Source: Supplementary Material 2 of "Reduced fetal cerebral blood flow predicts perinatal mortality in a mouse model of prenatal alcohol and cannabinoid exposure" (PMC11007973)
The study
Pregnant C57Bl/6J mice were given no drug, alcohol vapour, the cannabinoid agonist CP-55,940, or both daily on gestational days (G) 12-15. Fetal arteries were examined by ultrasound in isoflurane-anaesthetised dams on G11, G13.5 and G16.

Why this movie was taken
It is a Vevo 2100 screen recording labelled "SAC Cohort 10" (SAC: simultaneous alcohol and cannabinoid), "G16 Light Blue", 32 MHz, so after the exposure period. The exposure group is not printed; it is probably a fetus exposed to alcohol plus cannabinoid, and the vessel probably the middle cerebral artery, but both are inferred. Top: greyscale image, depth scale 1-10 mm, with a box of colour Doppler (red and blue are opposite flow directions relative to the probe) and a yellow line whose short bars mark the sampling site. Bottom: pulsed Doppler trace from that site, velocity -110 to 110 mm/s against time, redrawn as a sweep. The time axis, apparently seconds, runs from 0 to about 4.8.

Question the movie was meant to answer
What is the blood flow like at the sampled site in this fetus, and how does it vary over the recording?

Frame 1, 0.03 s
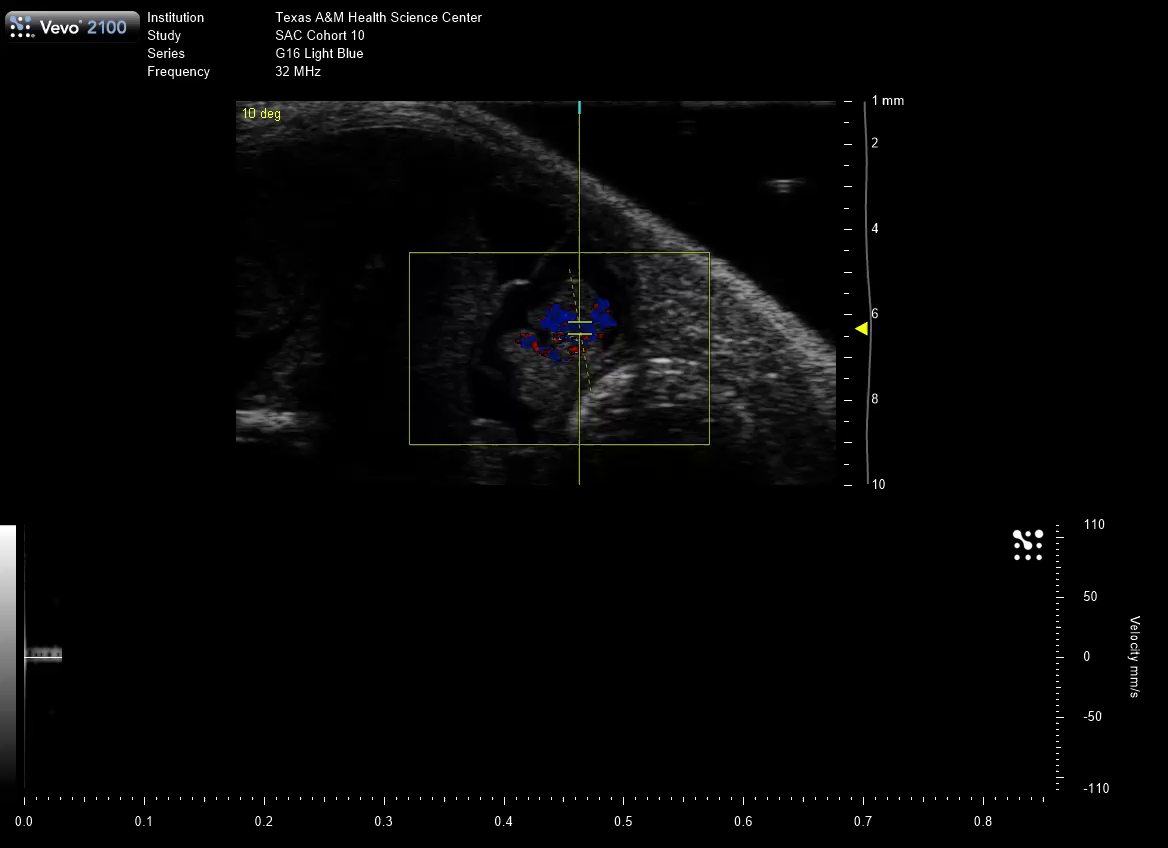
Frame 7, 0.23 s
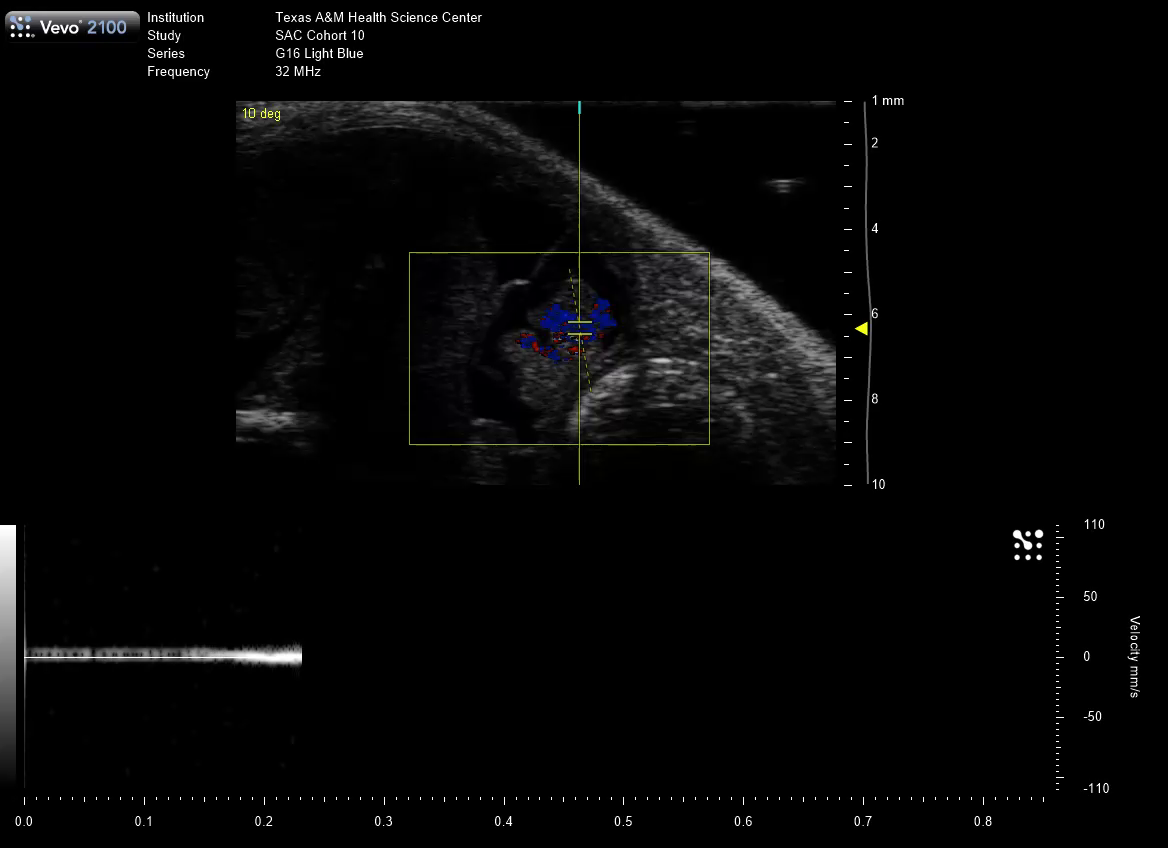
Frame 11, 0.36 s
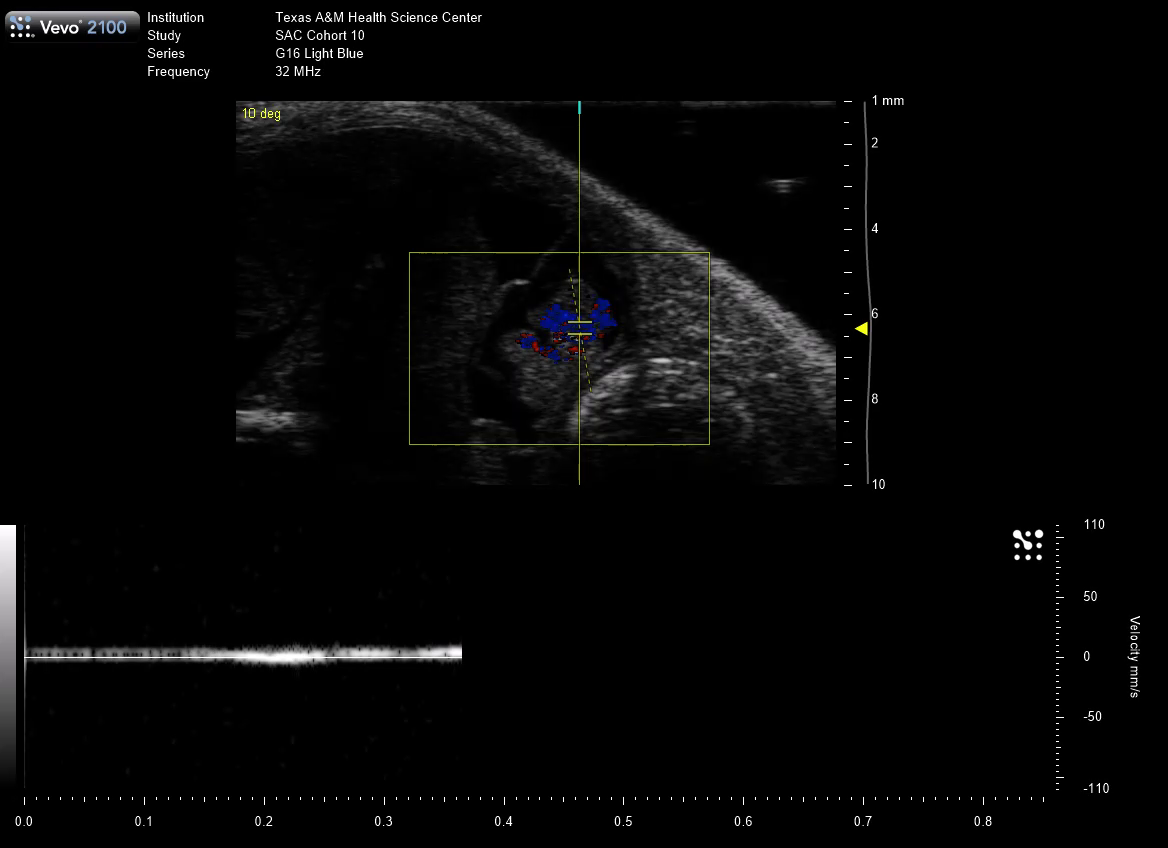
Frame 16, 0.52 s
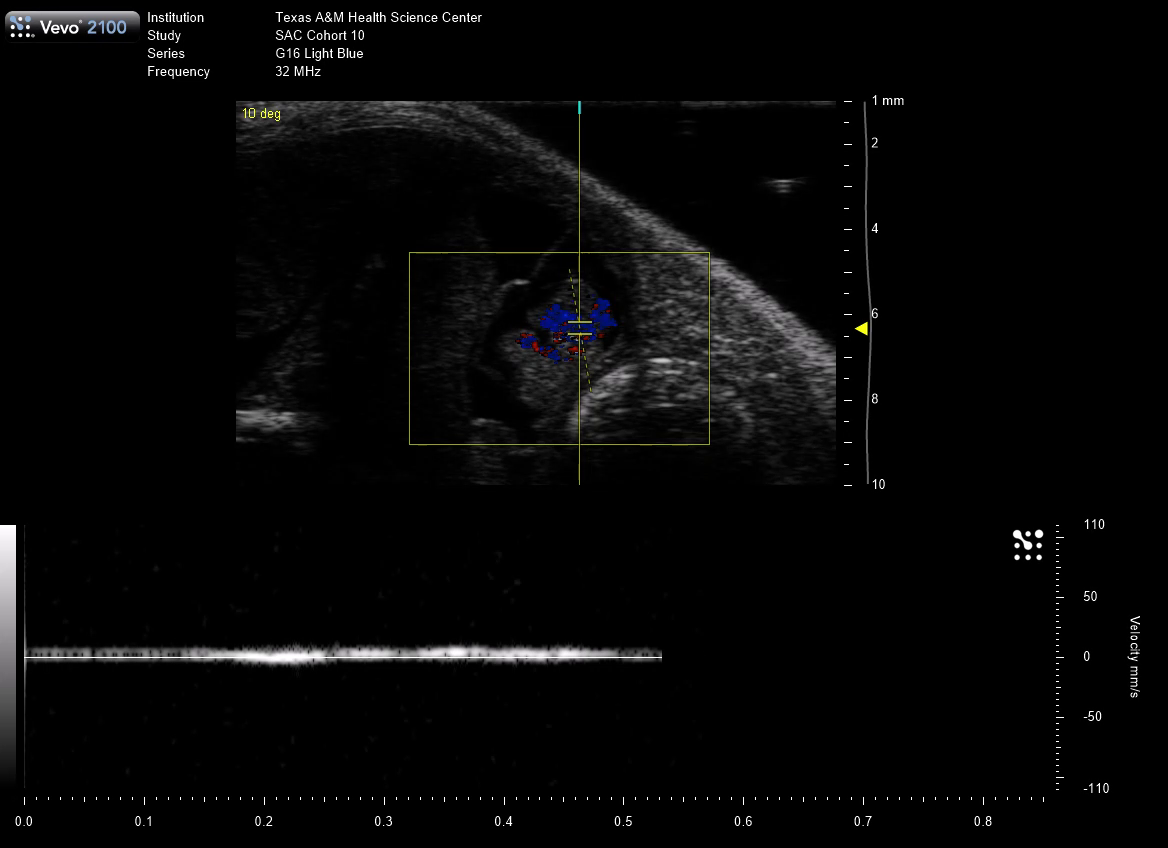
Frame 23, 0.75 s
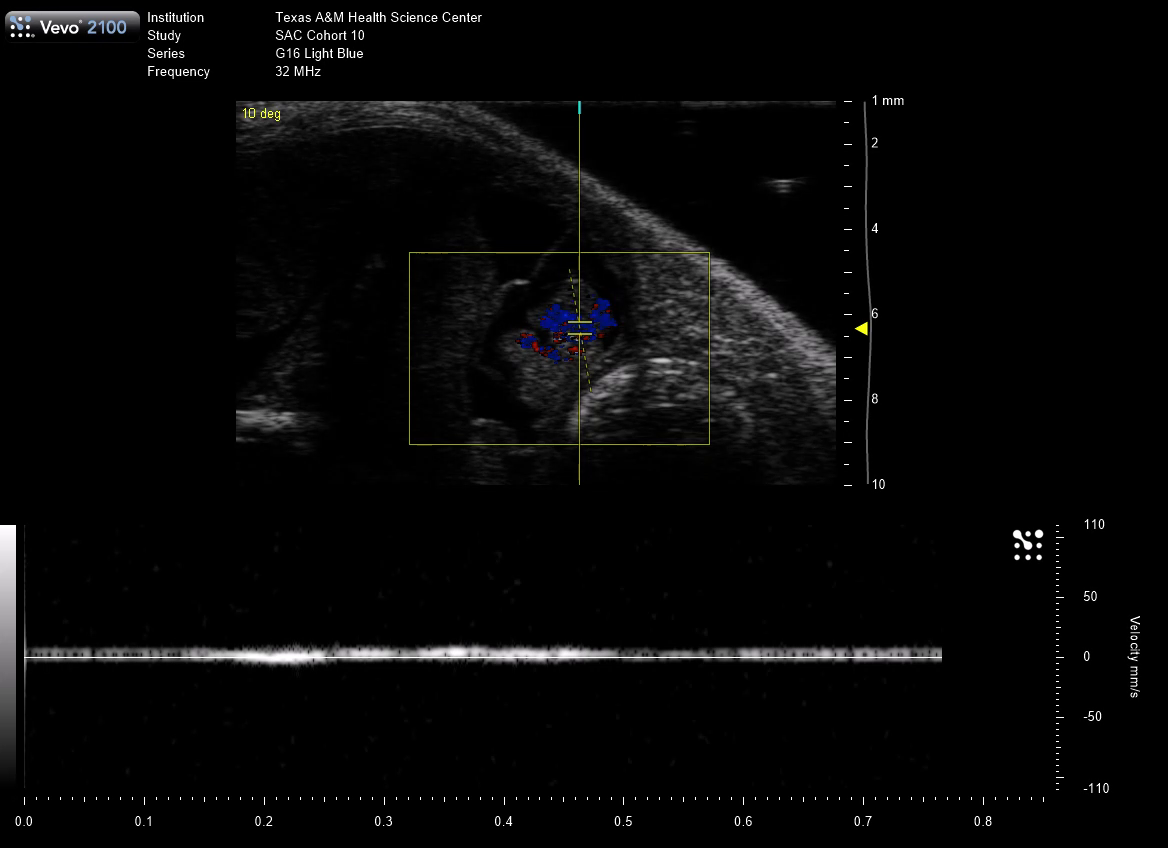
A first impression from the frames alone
No arterial pulse although the gate sits on a Doppler patch and the angle line is nearly along the beam. Seen: through 4.80 s the trace never leaves roughly 10 mm/s of zero. The gate (bars about 0.3 mm apart) overlaps the dominant Doppler patch, and the dashed angle line is only slightly tilted from the beam. Known: a fetal heart at this age should beat many times in this span, and flow nearly along the beam gives a strong shift. Inference: if the patch were an artery in that orientation it should have registered. So the patch is not arterial, the held image no longer matched the tissue, or flow was very weak or arrested. The drawn angle is the operator's assumption, so a perpendicular stream is less favoured but not excluded.

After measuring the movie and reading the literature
No heartbeat-driven flow in a drug-exposed mouse fetus
In this one small day-16 mouse fetus the Doppler trace shows no fetal pulse, only a slow modulation that matches a mother's breathing; the paper already reports this as near loss of brain blood flow, and a companion movie with the same label also shows no heartbeat in the plane filmed.

First, what could not be tested: no recording targets this conceptus's heart, no umbilical spectral trace is supplied and its fate is not given. Death is therefore an inference. One affected conceptus was available.

A fetal artery should throw up a plume with each heartbeat. In the control middle cerebral artery it does, to about 100 mm/s at about 148 beats/min. Here 0 of about 12 expected beats appear. For 95% of the time the bright band stays within about 9 mm/s above zero and 5 mm/s below; a faint synthetic pulse beyond 10 mm/s would have been found. Slower pulses could hide. The observation is confirmed.

The band does brighten 3 times, about 1.9 s apart. No breathing trace is printed, but the interval fits an anaesthetised dam (34-35 breaths/min in the control).

The first reader suspected a non-arterial patch, a slipped image or weak flow. The image is held. But Supplementary Material 3 films the same view live, with colour over the mapped gate in 62% of pixel-frames. Between the image-wide jerks, that colour oscillates by 4-9%, against 67% in the control cord; an added 10% oscillation was detectable. The grey tissue is nearly as still as neighbouring tissue, whereas the control trunk moves more than twice as much as its placenta. A simple gate miss is therefore not enough. Against me: two of eight tests hinted at a very slow rhythm, at the edge of the range tested, and the patch as a whole has most power at 6 cycles per 100 frames, possibly a breathing harmonic. A very slow heart is not excluded. The 'strong shift' premise is weak, since the patch reads only about 6 mm/s and colour readings are unreliable.

The source paper reports the finding. Fig. 3C prints this trace, and the text describes near loss of MCA flow in one cannabinoid and two alcohol-plus-cannabinoid growth-restricted fetuses, with umbilical flow reversal in the colour movie. Small additions: the lumps in Fig. 3C are left over from the preceding sweep, and the supposed reversal has no measurable beat of 10% or more. The body is about 2.6 x 3.3 mm in this plane, against a normal crown-rump length of 9.3 mm by day 13, though plane matters. Small size, slowing and loss of heartbeat is the known course of mouse resorption. I put death or absent circulation at about 60%. The main counter-evidence is the paper's 'near loss' wording and a plotted CPR of zero, which needs some umbilical signal unless zero was assigned. Heart M-mode and a reanalysis without zero-flow fetuses would decide.

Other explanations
1. Live fetus with heart out of plane and MCA flow lost or below about 10 mm/s (close to the authors' reading): 30-35%. For: near-loss wording, defined CPR. Against: no beat of 10% or more in the coloured areas, including the one boxed as umbilical artery, and tissue nearly as still as maternal tissue. A very slow heart (bradycardia) belongs here and is not excluded.
2. Gate missed the vessel or held image had slipped: the image is held, but MOESM3 puts colour over the mapped gate in 62% of pixel-frames, without a beat. About 5-7% as sole cause; position in MOESM3 assumes the same probe position.
3. Perpendicular vessel: would not remove the beat from the rest of the colour patch. About 3%.
4. Slow steady (venous) flow in the patch: compatible with either of the main readings and not excluded; median colour reading -6 mm/s would sit inside the clutter band. The band is skewed positive while blue means away, unless the display is inverted.
5. Insensitive recording: specks and the slow modulation are visible. About 3%.
The first reader's premise that the patch must give a strong shift is weak (colour reads only about 6 mm/s), but control-movie colours also read low (median 7.6).

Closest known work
PMC11007973 (opened; source): same trace and same absence of flow; treats the fetus as growth-restricted with flow reversal. Left as new: only the no-beat measurement in MOESM3, the slow-modulation reading and the stale-sweep point in Fig. 3C.
PMC4037759 (opened in passages), nearest independent paper: C57Bl/6 ultrasound; resorption goes from growth retardation to bradycardia (92 v 130 bpm), heartbeat cessation and removal; normal CRL 9.31 mm at day 13; on days 12-13 three embryos found dead or without visible heartbeat. Same: small conceptus, no beat seen. Differs: spontaneous, days 7-13, no drugs.
PMC5767031 (opened in passages): mouse growth restriction with low, absent or reversed end-diastolic umbilical flow; a changed diastole, not a missing pulse.
PMC6953269 (not opened; abstract): histology of ultrasound-identified resorptions.

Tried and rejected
Slow brightenings as fetal beats: less likely, since intervals match printed maternal respiration in MOESM5 and image-wide jerks in MOESM3; not formally excluded. Lumps repeating at one screen position as new events: rejected, old sweep data ahead of the cursor. Mixed red/blue fraction as a test of disorder: 0.46 here v 0.49 in control, no discrimination. Colour-bar velocity as absolute speed: reads low in control too. Full-record greyscale beat fraction (conceptus max 0.48 v control max 0.82): breathing could mask a beat, so replaced by between-jerk windows. AR(1) p values: too weak even in control. Two scripts ran out of memory and were rerun.

